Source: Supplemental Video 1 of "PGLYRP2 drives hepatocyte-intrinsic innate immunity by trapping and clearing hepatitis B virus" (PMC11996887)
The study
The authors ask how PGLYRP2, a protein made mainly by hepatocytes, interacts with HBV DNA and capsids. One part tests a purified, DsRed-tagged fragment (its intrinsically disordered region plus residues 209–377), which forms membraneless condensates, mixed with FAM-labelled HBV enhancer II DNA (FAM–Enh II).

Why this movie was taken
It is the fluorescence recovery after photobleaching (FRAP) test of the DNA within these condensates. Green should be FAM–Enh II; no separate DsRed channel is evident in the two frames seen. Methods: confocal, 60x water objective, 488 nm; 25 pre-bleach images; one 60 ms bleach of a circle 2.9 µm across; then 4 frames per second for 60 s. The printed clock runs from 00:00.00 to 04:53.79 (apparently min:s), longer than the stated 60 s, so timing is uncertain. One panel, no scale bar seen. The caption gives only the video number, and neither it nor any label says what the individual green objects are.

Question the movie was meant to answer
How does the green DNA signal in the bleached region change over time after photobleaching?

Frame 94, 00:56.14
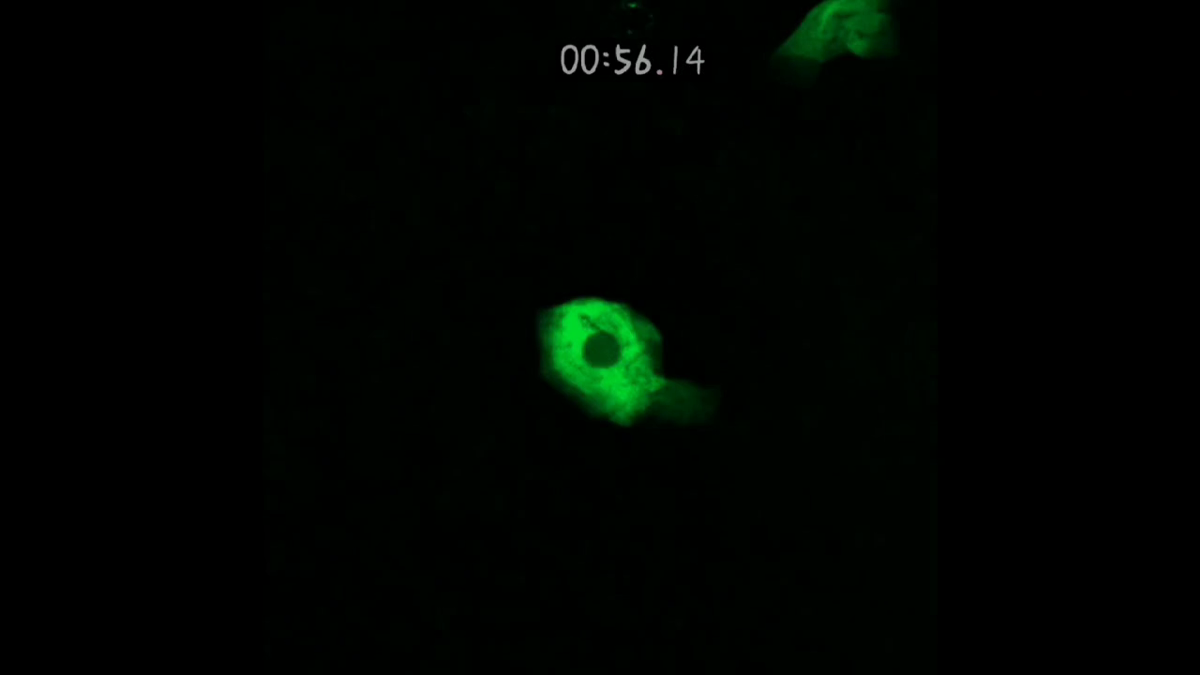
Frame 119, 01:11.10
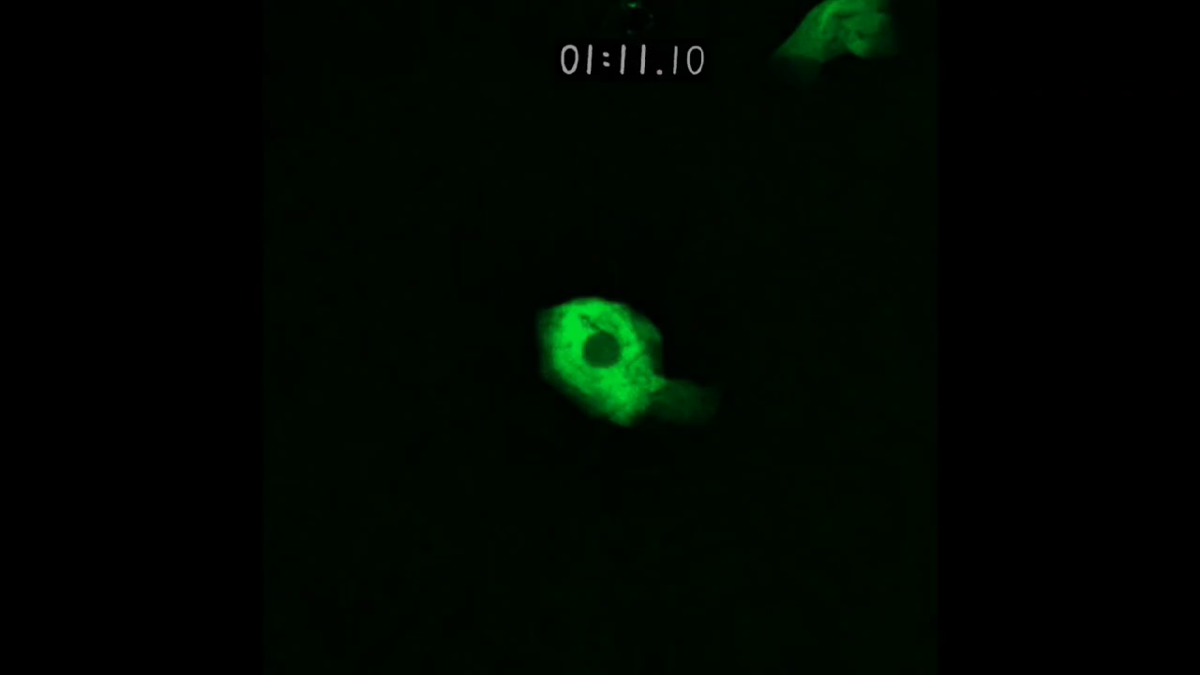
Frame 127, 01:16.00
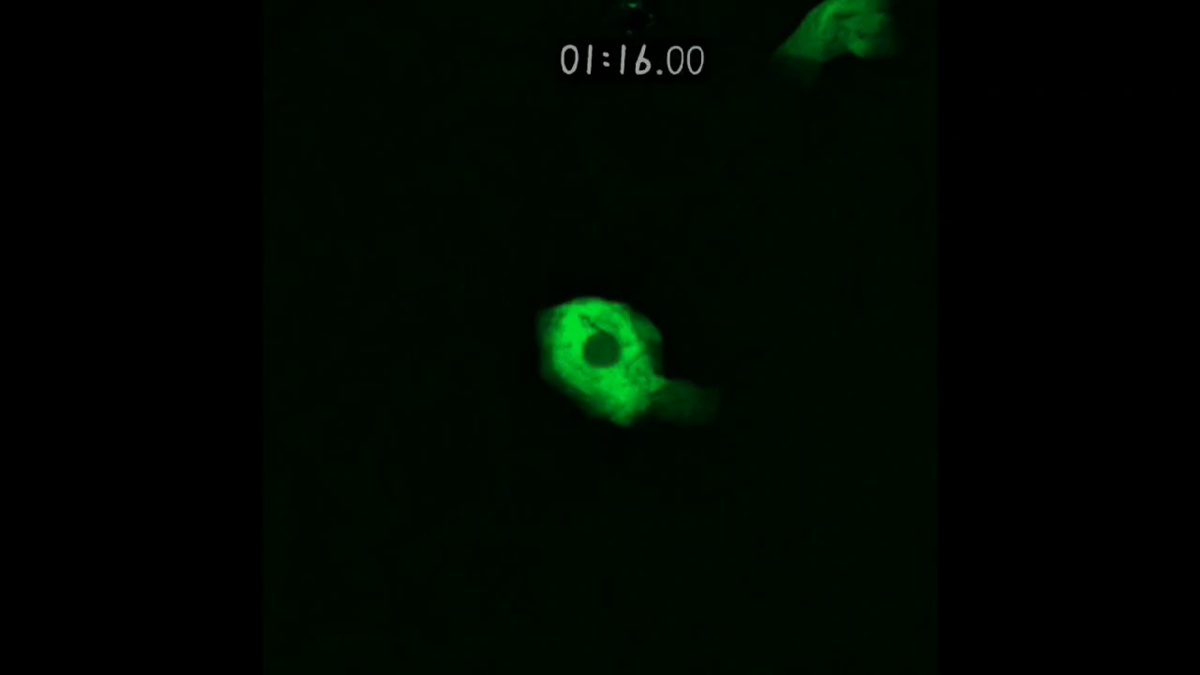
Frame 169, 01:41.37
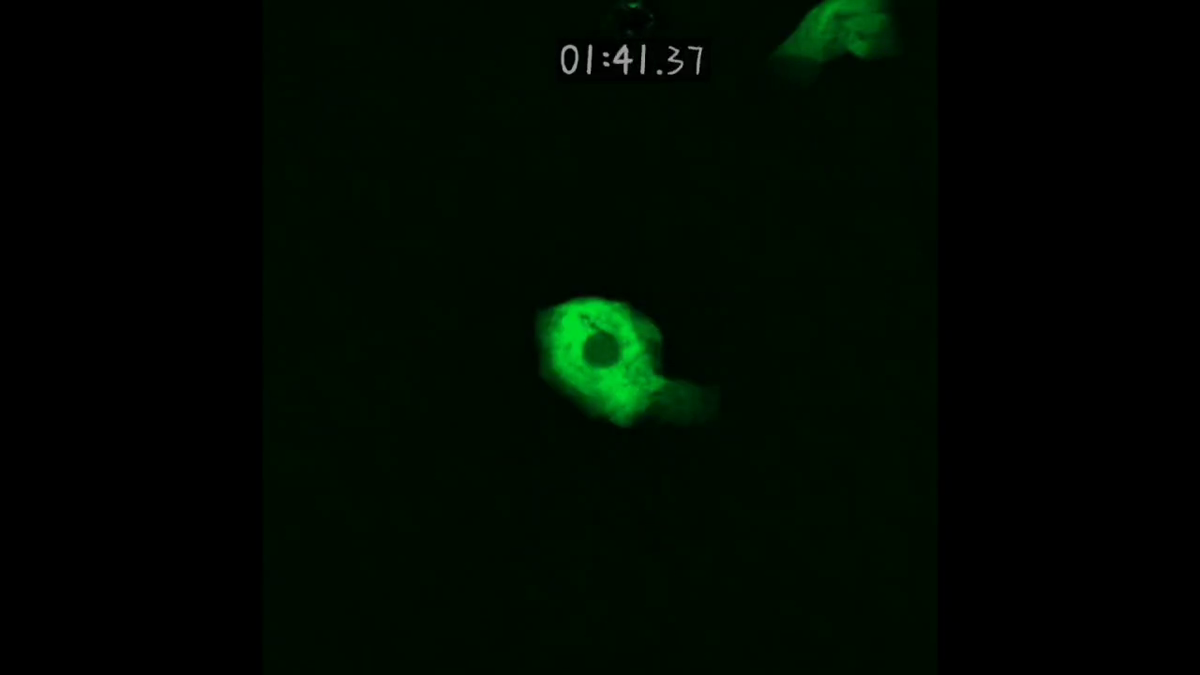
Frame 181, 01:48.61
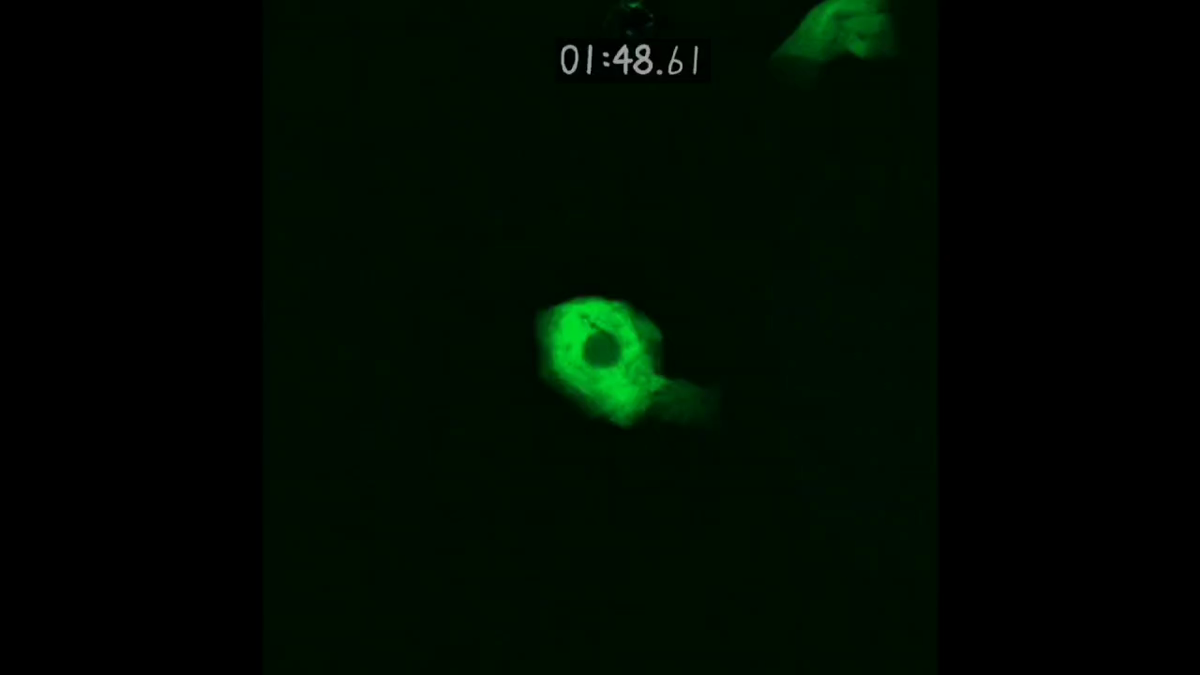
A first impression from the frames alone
Imaging loss of FAM combined with a rescaled display could explain several slow changes at once. The solution rises evenly from near black, while the thin margins around the image and the box behind the clock stay black. The rise therefore belongs to the image data or its display scaling, not to a brightness offset added to the finished video. The brightest condensate stays at similar display brightness while the faint lobe sinks toward the background. My inference is that FAM throughout the bodies fades under repeated 488 nm imaging and each image is rescaled to its own range, which lifts a constant detector offset. That would compress contrast, raise the solution without a halo and raise the dark circle. It would also undercut the earlier argument that steady surrounding brightness excludes general fading. A single monotonic rescaling cannot make the circle overtake a shoulder that began brighter, so unequal fading, focus change or real exchange would still be needed. DNA leaking into the solution is the competing biological explanation.

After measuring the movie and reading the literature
Rising background inflates the DNA recovery signal
In the one bleaching movie available, the whole background brightens while 45 of 51 unbleached patches of the condensate lose contrast, so roughly 40–50% of the bleached spot's on-screen recovery can be reproduced without any DNA moving back; the cause of the background rise was not tested.

What cannot be tested comes first. There is one movie, one bleached disc, no raw counts and no unbleached control, so the first reader's cause, FAM fading with per-frame rescaling, remains inference.

The observation holds. Solution climbs from near black to 37–39 green units, almost linearly after frame 90, with no gradient around the condensate, while margins and clock box stay dark. The bright core and frame maximum stay steady. Measured above solution, 45 of 51 unbleached blocks and 12 of 15 spot-sized discs lose contrast: 19% in the core, 47% in the lobe, 70% in its tail. One correction: the lobe brightens on screen, only more slowly than the solution.

The interpretation is partly supported. To about frame 150 unbleached pixels follow one straight-line remap (r2 at least 0.99), and its final intercept, 39.6, matches the solution, 38.3. That remap takes the disc from 62 to 88–90, or 94 with blur; it reaches 126. So roughly 40–50% of its rise needs no DNA movement (bootstrap 38–51% without blur). Subtracting solution lowers recovery from 44% to 19–34%.

Several measurements limit this. Rank order among unbleached pixels decays, texture smooths and blur improves the fit, so focus or structure changed too. Six of 51 blocks gain contrast. Until about frame 300 the disc's gain is not exceptional: 1 of 15 same-sized and 4 of 37 smaller discs match it. Only at frames 400 and 488 does it exceed all 15, and single unbleached pixels still reach higher. A late disc-specific rise is therefore probable, not proven. The paper's qualitative claim of slow recovery survives; its size cannot be read from display values. Smoother rather than grainier texture also speaks against simple stretching of a fading signal.

Leakage from the two visible bodies is unlikely if the display was fixed: solution gained about 63 times what they lost. The missing halo proves nothing, as free DNA mixes quickly.

The disc keeps its radius while its floor rises evenly, though its edge widens in mid-movie. That hints against simple sideways spreading but does not separate exchange, axial supply and dye reactivation.

The Methods passages read describe no background or fade correction. Figure 3F shows the greener solution at 60 and 120 s without comment. Its 240 s panel resembles frames 8–13 more than the movie at that time; this is by eye, unregistered, and worth checking in raw files. Supplement Fig. S3 is docking only. FRAP background and fading correction are established needs. This is an ordinary measurement artefact, of practical interest.

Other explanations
1. DNA leaking from the visible bodies into solution. FOR: both bodies lose contrast; lack of a halo does not exclude it, since free DNA should mix across the field in seconds (established knowledge). AGAINST: if the display is fixed, solution gained about 63 times the signal lost by the 2 bodies in view and 7 times all they held. The test depends on fixed display limits, which are unknown. About 5%; release outside the field or drying is untested.
2. Focus drift or settling, with stray light or glass-bound dye. FOR: blur sigma 4 px fits best late, texture falls, shoulder and left rim rise then drop near frame 300; local contrast gains in some unbleached discs. AGAINST: blur improves fit only modestly (rms 16.5→15.2), predicts 94 not 126, and hole edge width is unchanged overall (20–80%: 6.3→7.2→5.9 px, widening mid-movie). Contributor likely; sole cause about 20%.
3. Real DNA exchange in the disc. FOR: spot ends 31–38 units above prediction; late gain exceeds 15 of 15 spot-sized unbleached discs. AGAINST: before about frame 300 its gain is not exceptional (1 of 15; 4 of 37), and at frame 488 single unbleached pixels of equal starting brightness average 91.5, SD 20.6, 99th percentile 141.6, above the spot. Some genuine disc-specific rise about 60%; exchange, axial supply and dye reactivation are not separated.
4. Compression alone: unlikely (below 5%), as the rise lasts 400 frames beside dark margins; it does distort shadows and small steps.

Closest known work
Nearest opened: PMC4446327, FRAP normalisation and photofading correction: background must be subtracted, then fading corrected. Same principle; there background is a constant, here it climbs during recovery. PMC3415426 (opened): bleaching during image capture distorts FRAP; same proposed driver, no display rescaling. PMC4169462 (opened in passages): photoswitching creates FRAP artefacts with fluorescent proteins; a lead only for FAM. PMC11672287 (abstract only): ABCF1 phase-separates with HBV cccDNA; related biology only. Left as new: only the measured size of the effect in this one movie; no new principle.

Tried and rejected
Brightness added to the finished video: rejected, margins and clock box stay dark. Halo: none. Drift: at most 0.9 px. Purely monotonic remap: insufficient. Blur alone closing the hole: insufficient. Leakage from visible bodies: disfavoured if the display is fixed. My earlier statements that the spot was the only region gaining contrast and that every unbleached region lost it were wrong: 6 of 51 blocks and 3 of 15 discs gain, and before about frame 300 the spot is not exceptional. A noise test of digital stretching was not usable on compressed video. The 'clockbox' trace in a check lay just below the box and was replaced by a check. Checks failed and gave no measurements.

